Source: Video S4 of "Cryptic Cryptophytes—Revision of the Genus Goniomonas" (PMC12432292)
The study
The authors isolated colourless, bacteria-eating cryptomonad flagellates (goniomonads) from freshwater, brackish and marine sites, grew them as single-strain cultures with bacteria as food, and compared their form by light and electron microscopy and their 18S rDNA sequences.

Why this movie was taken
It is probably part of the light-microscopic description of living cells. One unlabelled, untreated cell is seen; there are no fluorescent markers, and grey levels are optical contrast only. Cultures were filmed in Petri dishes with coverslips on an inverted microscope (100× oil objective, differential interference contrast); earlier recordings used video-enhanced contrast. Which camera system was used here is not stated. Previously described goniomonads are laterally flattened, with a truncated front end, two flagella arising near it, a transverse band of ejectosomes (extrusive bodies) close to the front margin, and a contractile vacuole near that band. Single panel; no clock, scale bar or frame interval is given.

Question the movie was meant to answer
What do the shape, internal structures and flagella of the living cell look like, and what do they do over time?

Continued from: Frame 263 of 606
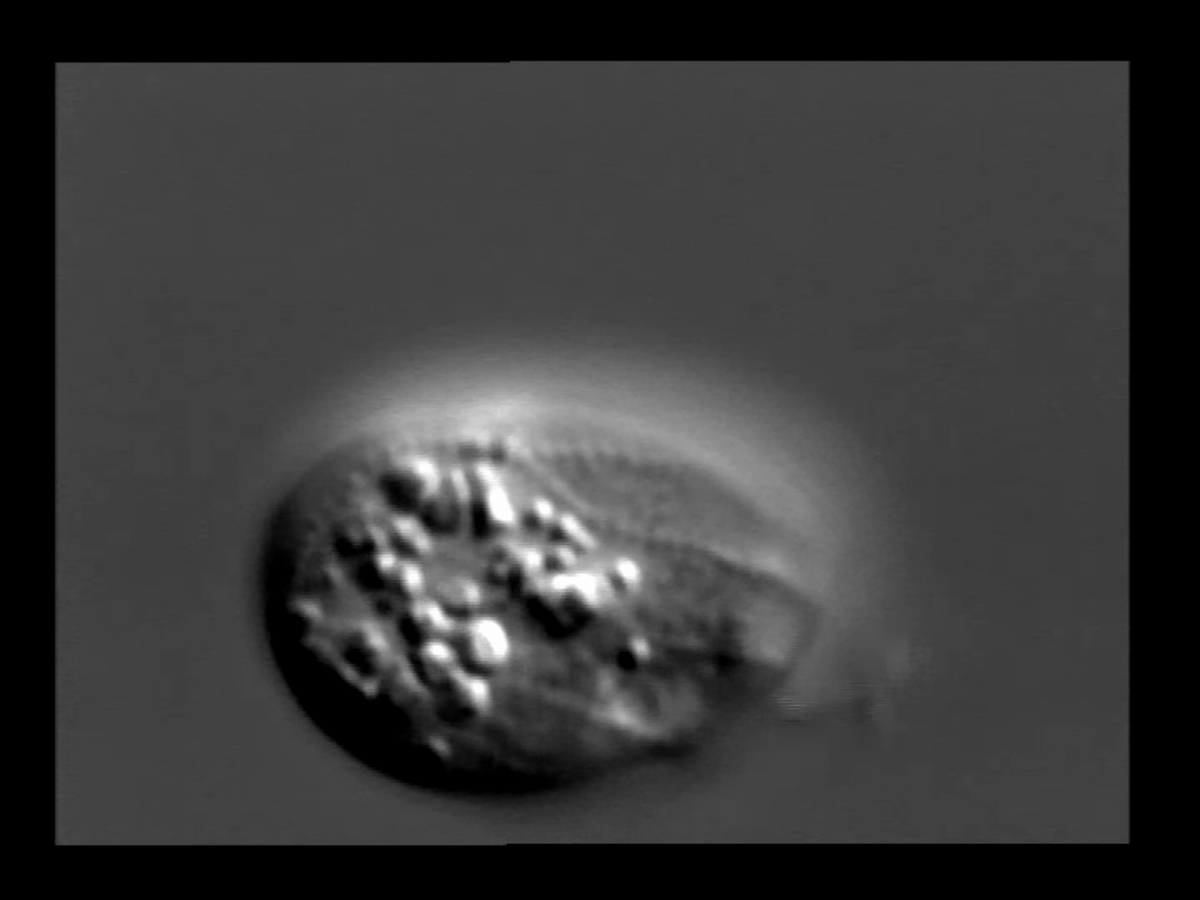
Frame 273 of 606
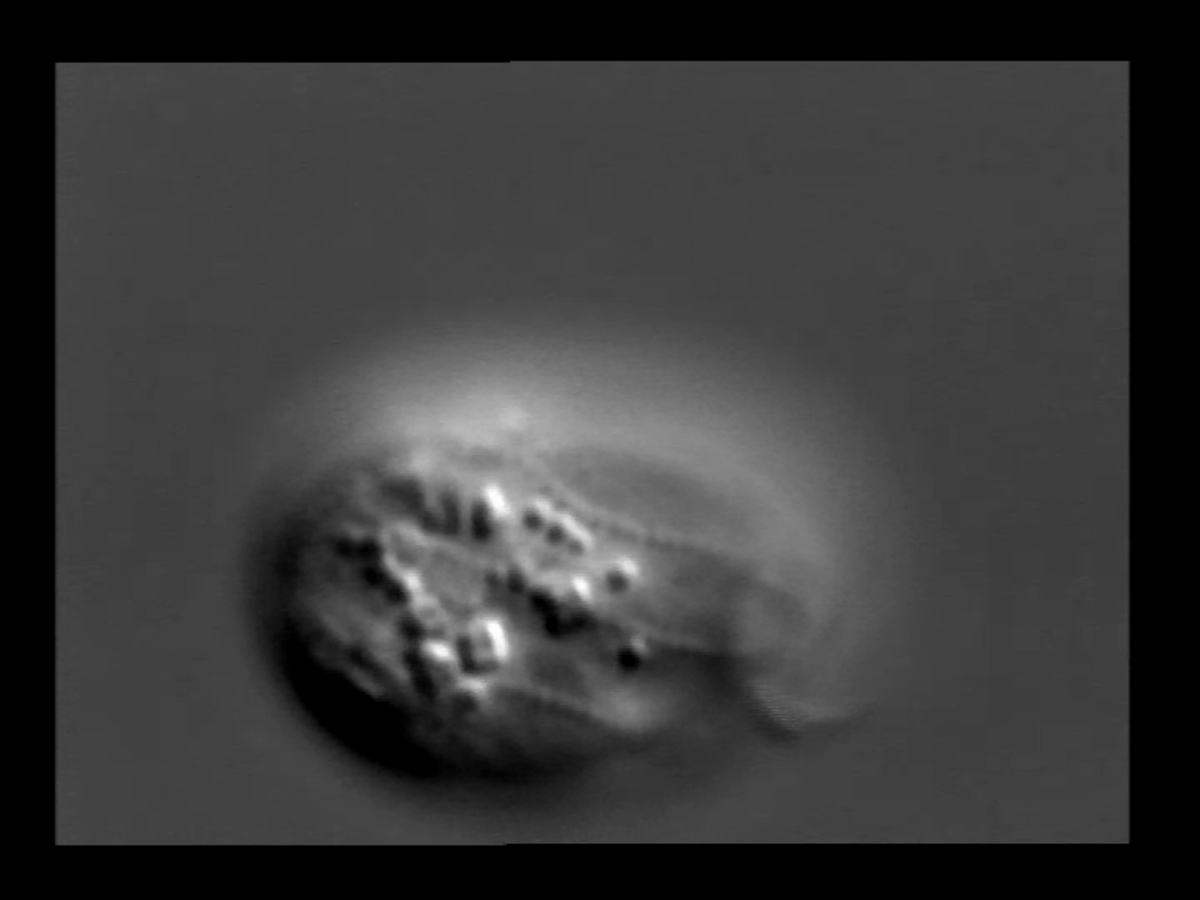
The goniomonad's flattened face now shows at least three roughly parallel, finely beaded lines, so the pattern looks like a repeated surface architecture rather than one or two isolated folds. As the outline and the outermost beads blur, the line nearest the convex margin stays dotted, a second emerges from the refractile bodies past the isolated dark grain toward the front, and a third sharpens as it runs lengthwise from the rear bodies to the vacuole site. This third line is not the steep oblique line, which has now faded: it lies farther back and runs parallel to the others, and for a time the two were visible together. A ridge or periplast plate border therefore explains the third line, while the oblique line still fits a deeper structure. Whether the beads are small ejectosomes remains unproven.

A flagellum comes into better view as a curved filament that leaves the front margin on the vacuole side and sweeps forward, still beating. Its base is not resolved in this plane, and neither is a second flagellum. The refractile bodies keep their positions. Only a blurred pale patch marks the vacuole site, so refilling cannot be judged here.

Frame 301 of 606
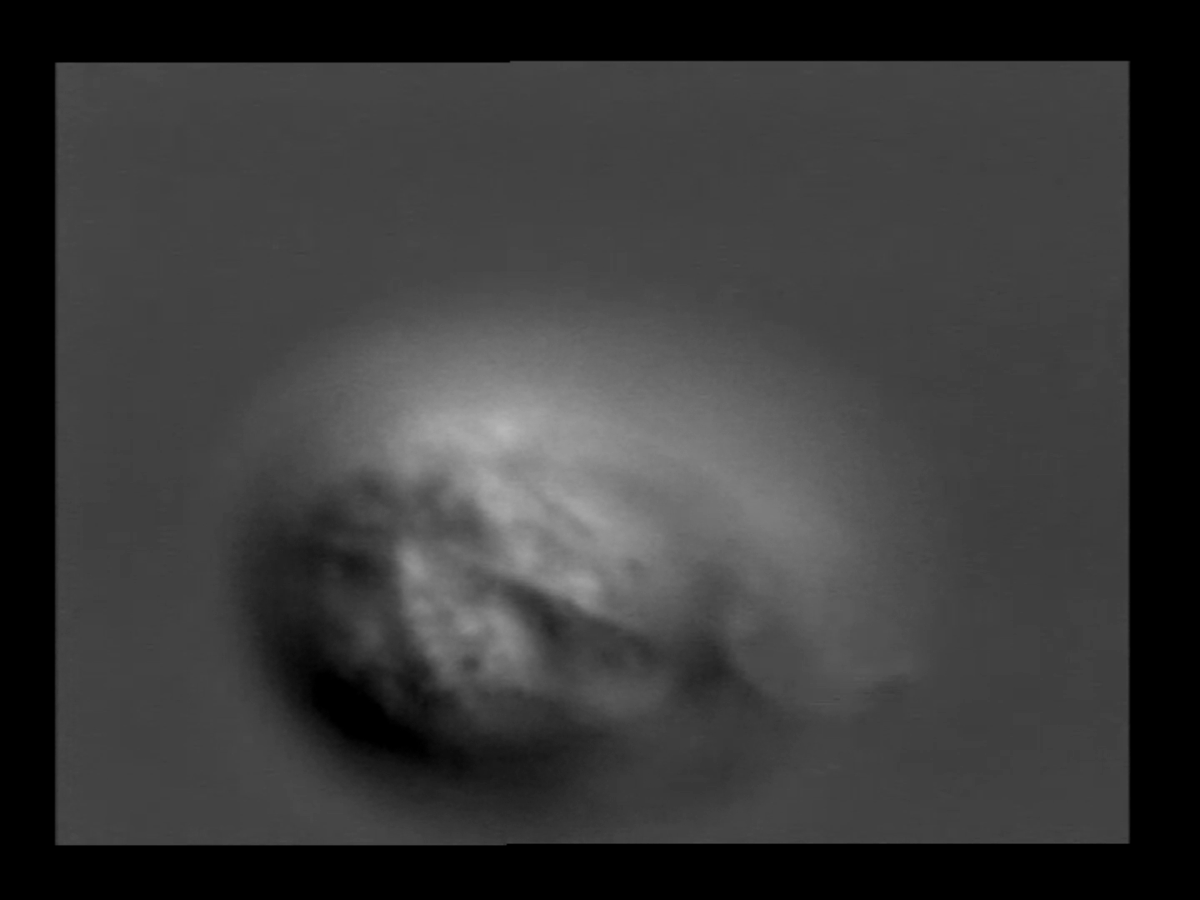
The goniomonad's flattened face probably carries a raised central ridge, because this structure stays visible longest as the focus passes out through the cell surface. The refractile bodies and the lone dark grain blur together without moving, so they are deeper and are not being digested or expelled. The beaded lines on either side fade too, while the middle line remains as a smooth step between a lighter and a darker slope, running from mid-cell toward the front. A fold or plate border on a convex face would give this relief and could stiffen the cell. Its beads disappear before its edge does, so they possibly lie just beneath the crest.

One flagellum briefly becomes a sharp, curved filament near the front end of this ridge, then extends farther from the cell, still beating. Its clarity while the cell body is blurred suggests that part of the beat passes outside this face. A second flagellum remains unconfirmed, and the vacuole cannot be assessed here.

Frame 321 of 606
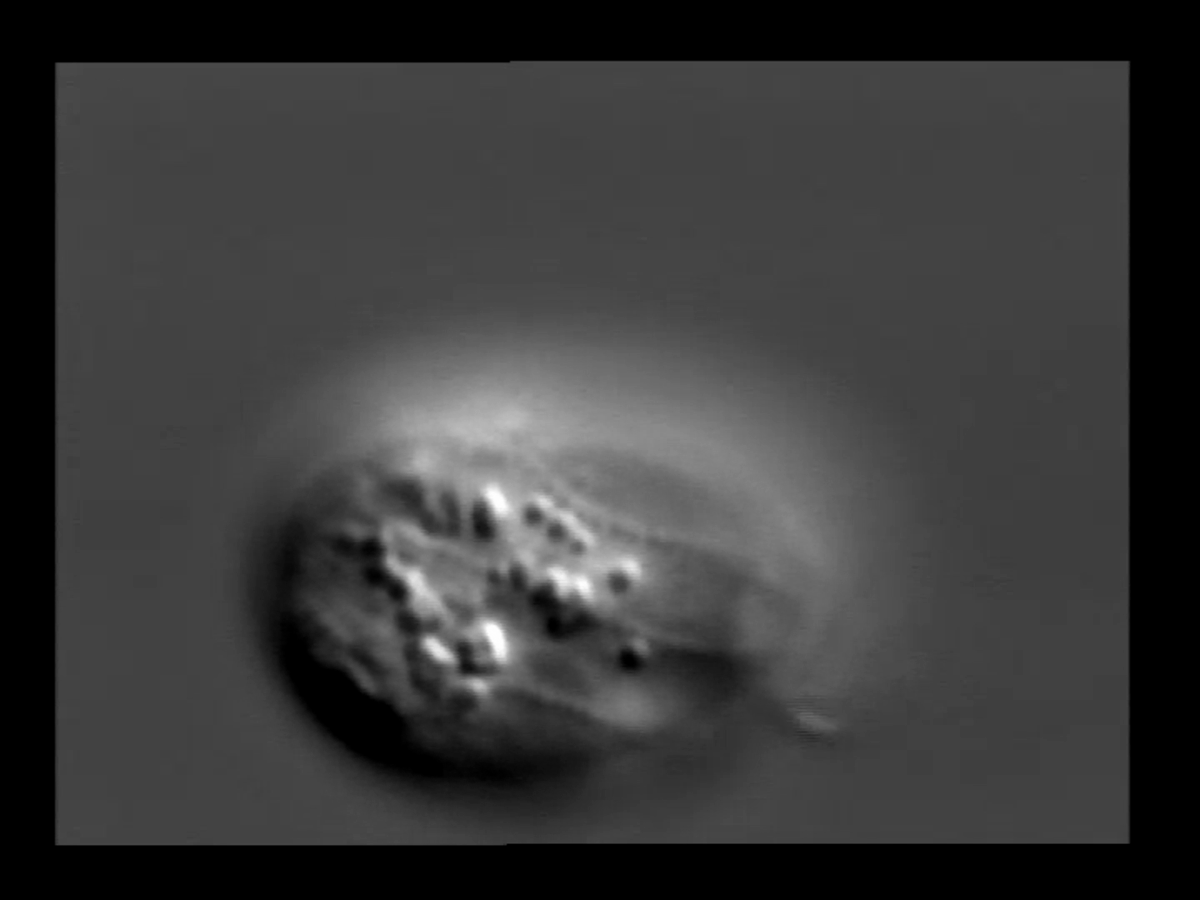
The goniomonad's digestive and storage inclusions have stayed in place while the focus was outside the cell. After a nearly static start, the refractile bodies sharpen together where they were before, and the lone dark grain returns at its old position ahead of them, so nothing has been visibly digested or expelled. They now share the focal plane with the surface lines, so many probably lie just beneath this face. They may be food vacuoles, lipid or other reserves, which contrast alone cannot separate.

The lines on either side of the central ridge reappear, running lengthwise toward the front, which supports a set of ridges or periplast plate borders. Near the rear margin, short wavy folds also emerge, so the stiffened surface is probably corrugated there too.

The flagellum keeps beating, seen first as a curved filament ahead of the cell and later as a short streak by the front corner. A pale patch persists near the vacuole site without a clear round boundary, so refilling remains unproven.

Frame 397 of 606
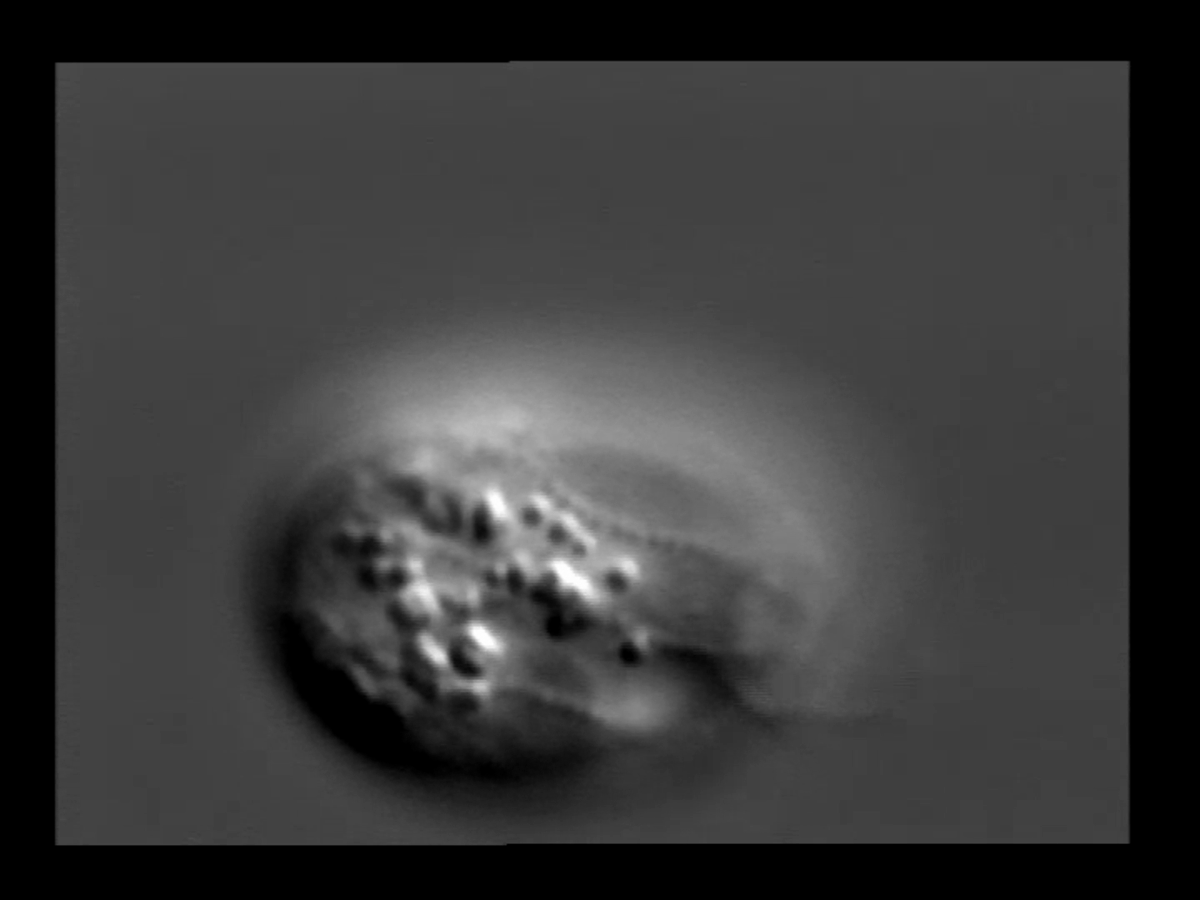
The goniomonad keeps its flagellum beating while the cell body stays in place, and the near-steady focus gives a better test of whether its contents move. The refractile bodies farther forward and the lone dark grain barely shift, but those toward the rear gradually change from a fused-looking chain into separate rounded bodies, mostly in the first half of the interval. Slight local cytoplasmic movement could do this. A small focus change or tilt is at least as likely, because the beads of the line nearest the convex margin also sharpen, and no inclusion clearly fuses or leaves.

The flagellum is seen in different bends and finally as a thin filament running outward from beyond the dark slope on the vacuole side of the front. Its base is not visible in this plane, and a second flagellum is still unresolved.

The pale patch over the vacuole site brightens gradually, by close to a tenth, while the rear of the cell and the background stay steady. A vacuole swelling out of focus beneath this face would do this, so refilling may be under way, but a slow drift of focus could contribute and no boundary is seen.

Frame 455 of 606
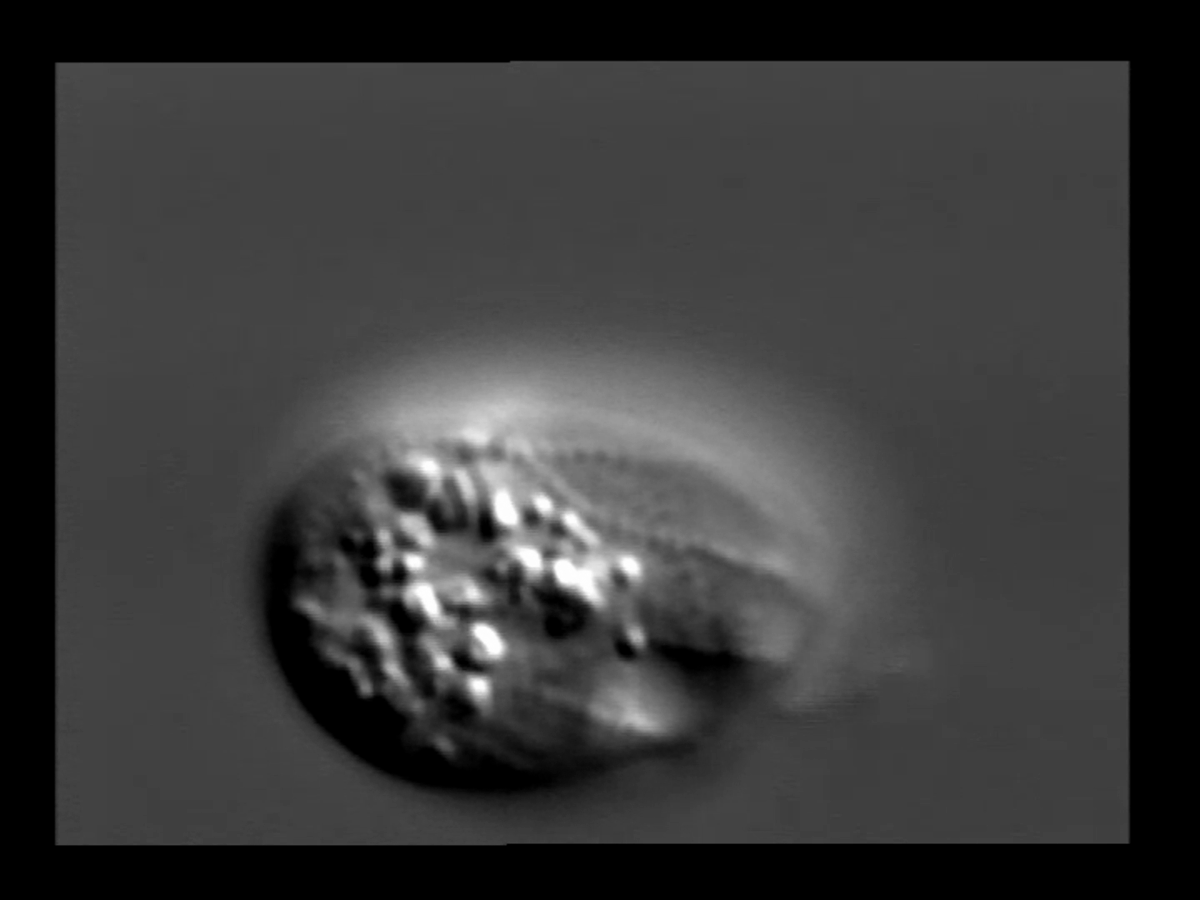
The goniomonad has probably refilled its contractile vacuole to a large extent. The pale patch over the site brightens a little more under steady focus. Then, as the focus moves back into the cell at the end, it becomes a broad, smoothly shaded body, brightest along its rear side. When the focus last lay at a comparable depth, on its way out of the cell, this site held several small compartments and an oblique line, so the change is unlikely to be focal alone. A complete boundary is not yet visible.

The flagellum keeps working while the inclusions barely move, so there is little sign of cytoplasmic streaming, and the rear rearrangement I noted last time is more likely a focus or tilt effect than flow. As the focus returns, the outline sharpens and more refractile bodies appear throughout the rear half, so these probable food vacuoles and reserves lie at several depths. A beaded row returns along the convex margin while the inner one remains visible, and the two converge toward the rear. Between them lies a clear, faintly stippled strip, as expected of periplast bounded by ridges.

The flagellum shows a recurring curved shape, then briefly a forked one. Two flagella could explain the fork, but so could one fast filament caught twice in a single video frame.

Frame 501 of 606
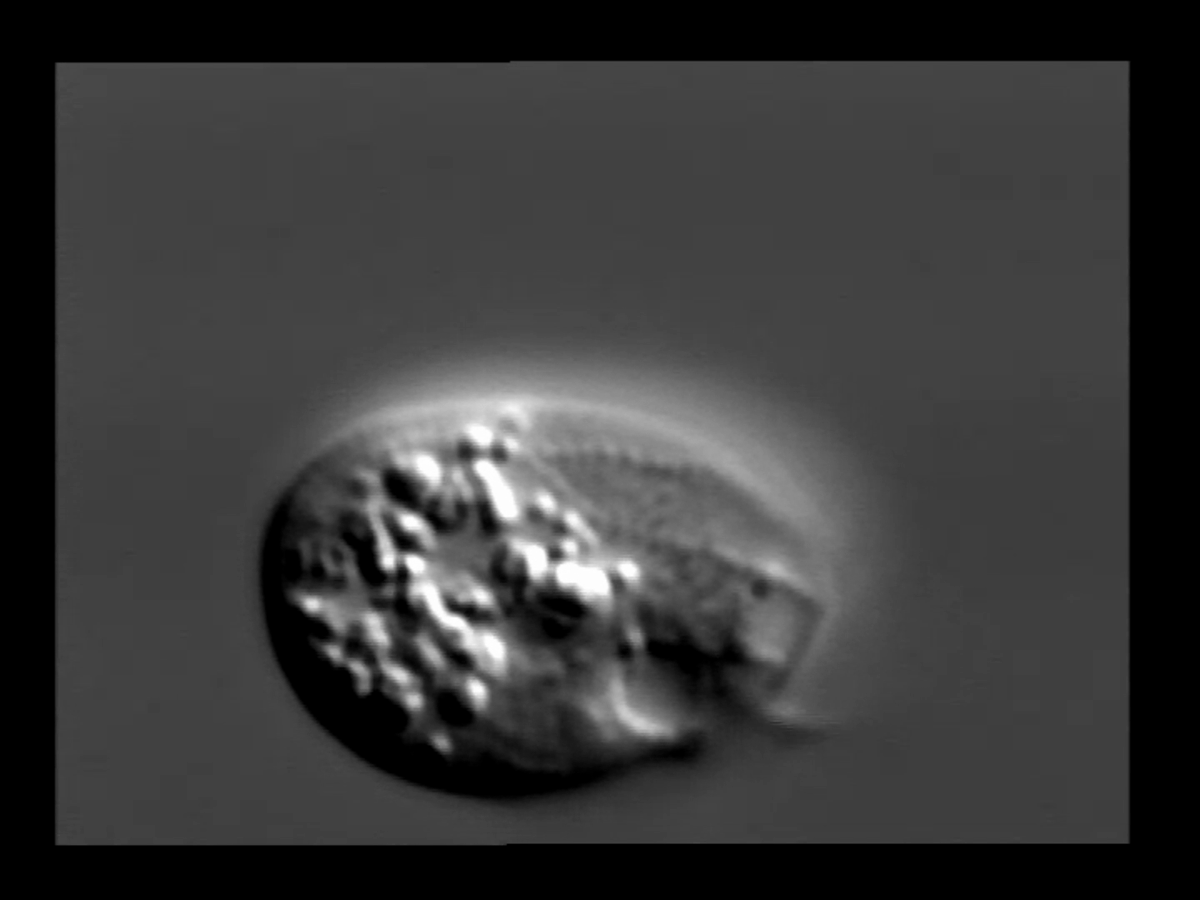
The goniomonad's refilled contractile vacuole is coming into view. At the site that emptied earlier, the pale patch gradually resolves into a smooth crescent partly enclosing a rounded space. Its shading is opposite to that of the granules, as it was for the first vacuole, so its contents are probably watery. The focus is moving deeper at the same time, so I can't tell whether the vacuole is still swelling; a depression of the front margin is also possible.

The truncated front end typical of goniomonads now becomes clear as a straight edge. The small dark body behind it lies at the end of the ejectosome band, where a grain was seen as the focus first moved outward, and is not the one lost earlier nearer the convex corner. The flagellum still beats, appearing as separated spots, then a long curve, and finally a short filament beside the corner nearest the vacuole. In mid-cell focus the beat fanned out from the opposite corner, so this is probably an outer part of a flagellum arching along the front rather than its insertion.

Refractile bodies sharpen and seem to join without travelling, as expected from focusing. A rod-shaped one could be an ingested bacterium or a reserve body.

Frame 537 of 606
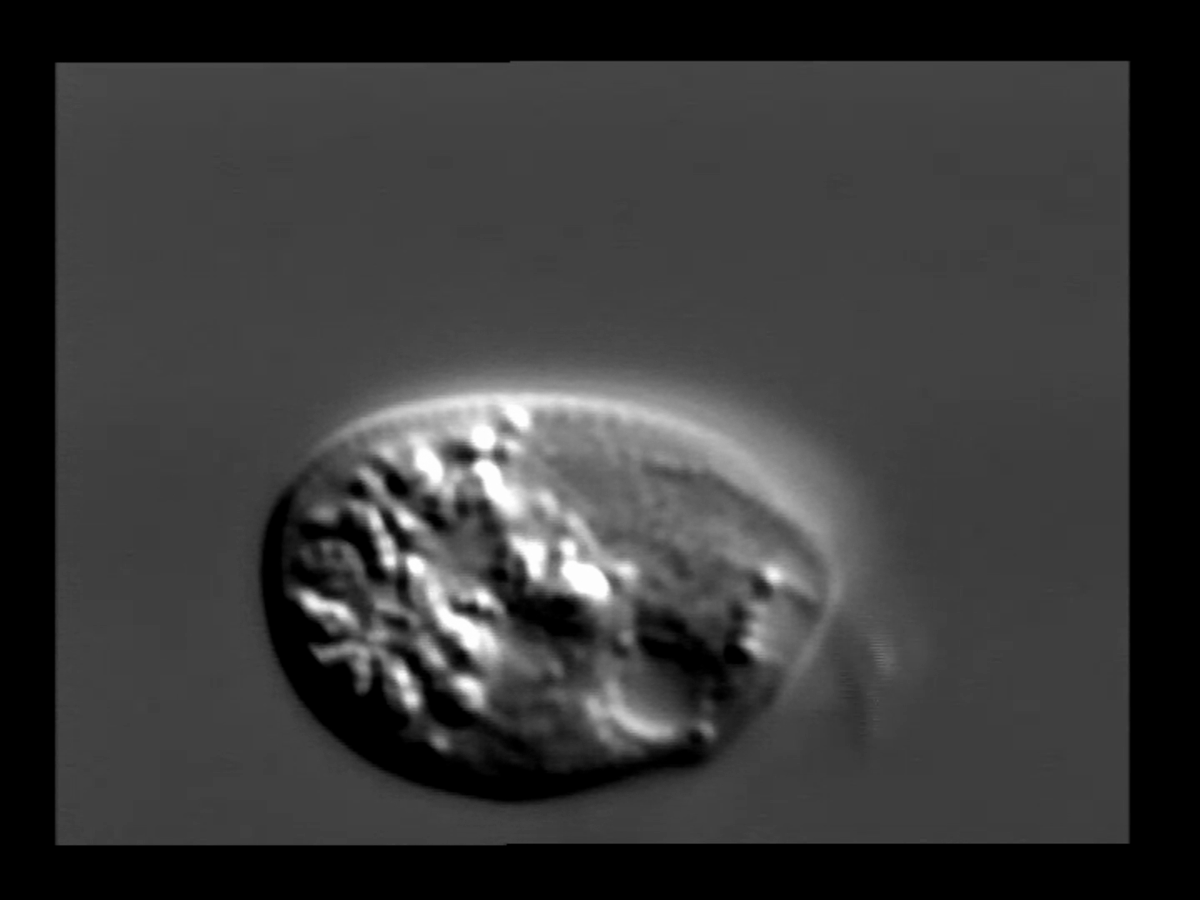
The goniomonad has very probably re-formed its contractile vacuole. The crescent at the old site opens into a more complete rounded space, and the cell margin now closes in front of it, placing it inside the cell and weakening the alternative of a depression of the front margin. The focus is still moving deeper, so its apparent enlargement does not measure filling.

The ejectosome band returns gradually as separate grains in a row just behind the front edge, still undischarged and placed where they could fire at anything disturbing the front. The dark body I noted there last time is this row's end grain. Another small body emerges between the vacuole and the nearby margin, where a refractile grain lay beside the first vacuole.

Marginal beads reappear, and rear inclusions change into a star-like cluster without clear travel, both expected from refocusing. The flagellar blur ends as two roughly parallel streaks; two flagella, or one fast filament caught twice, could produce them.

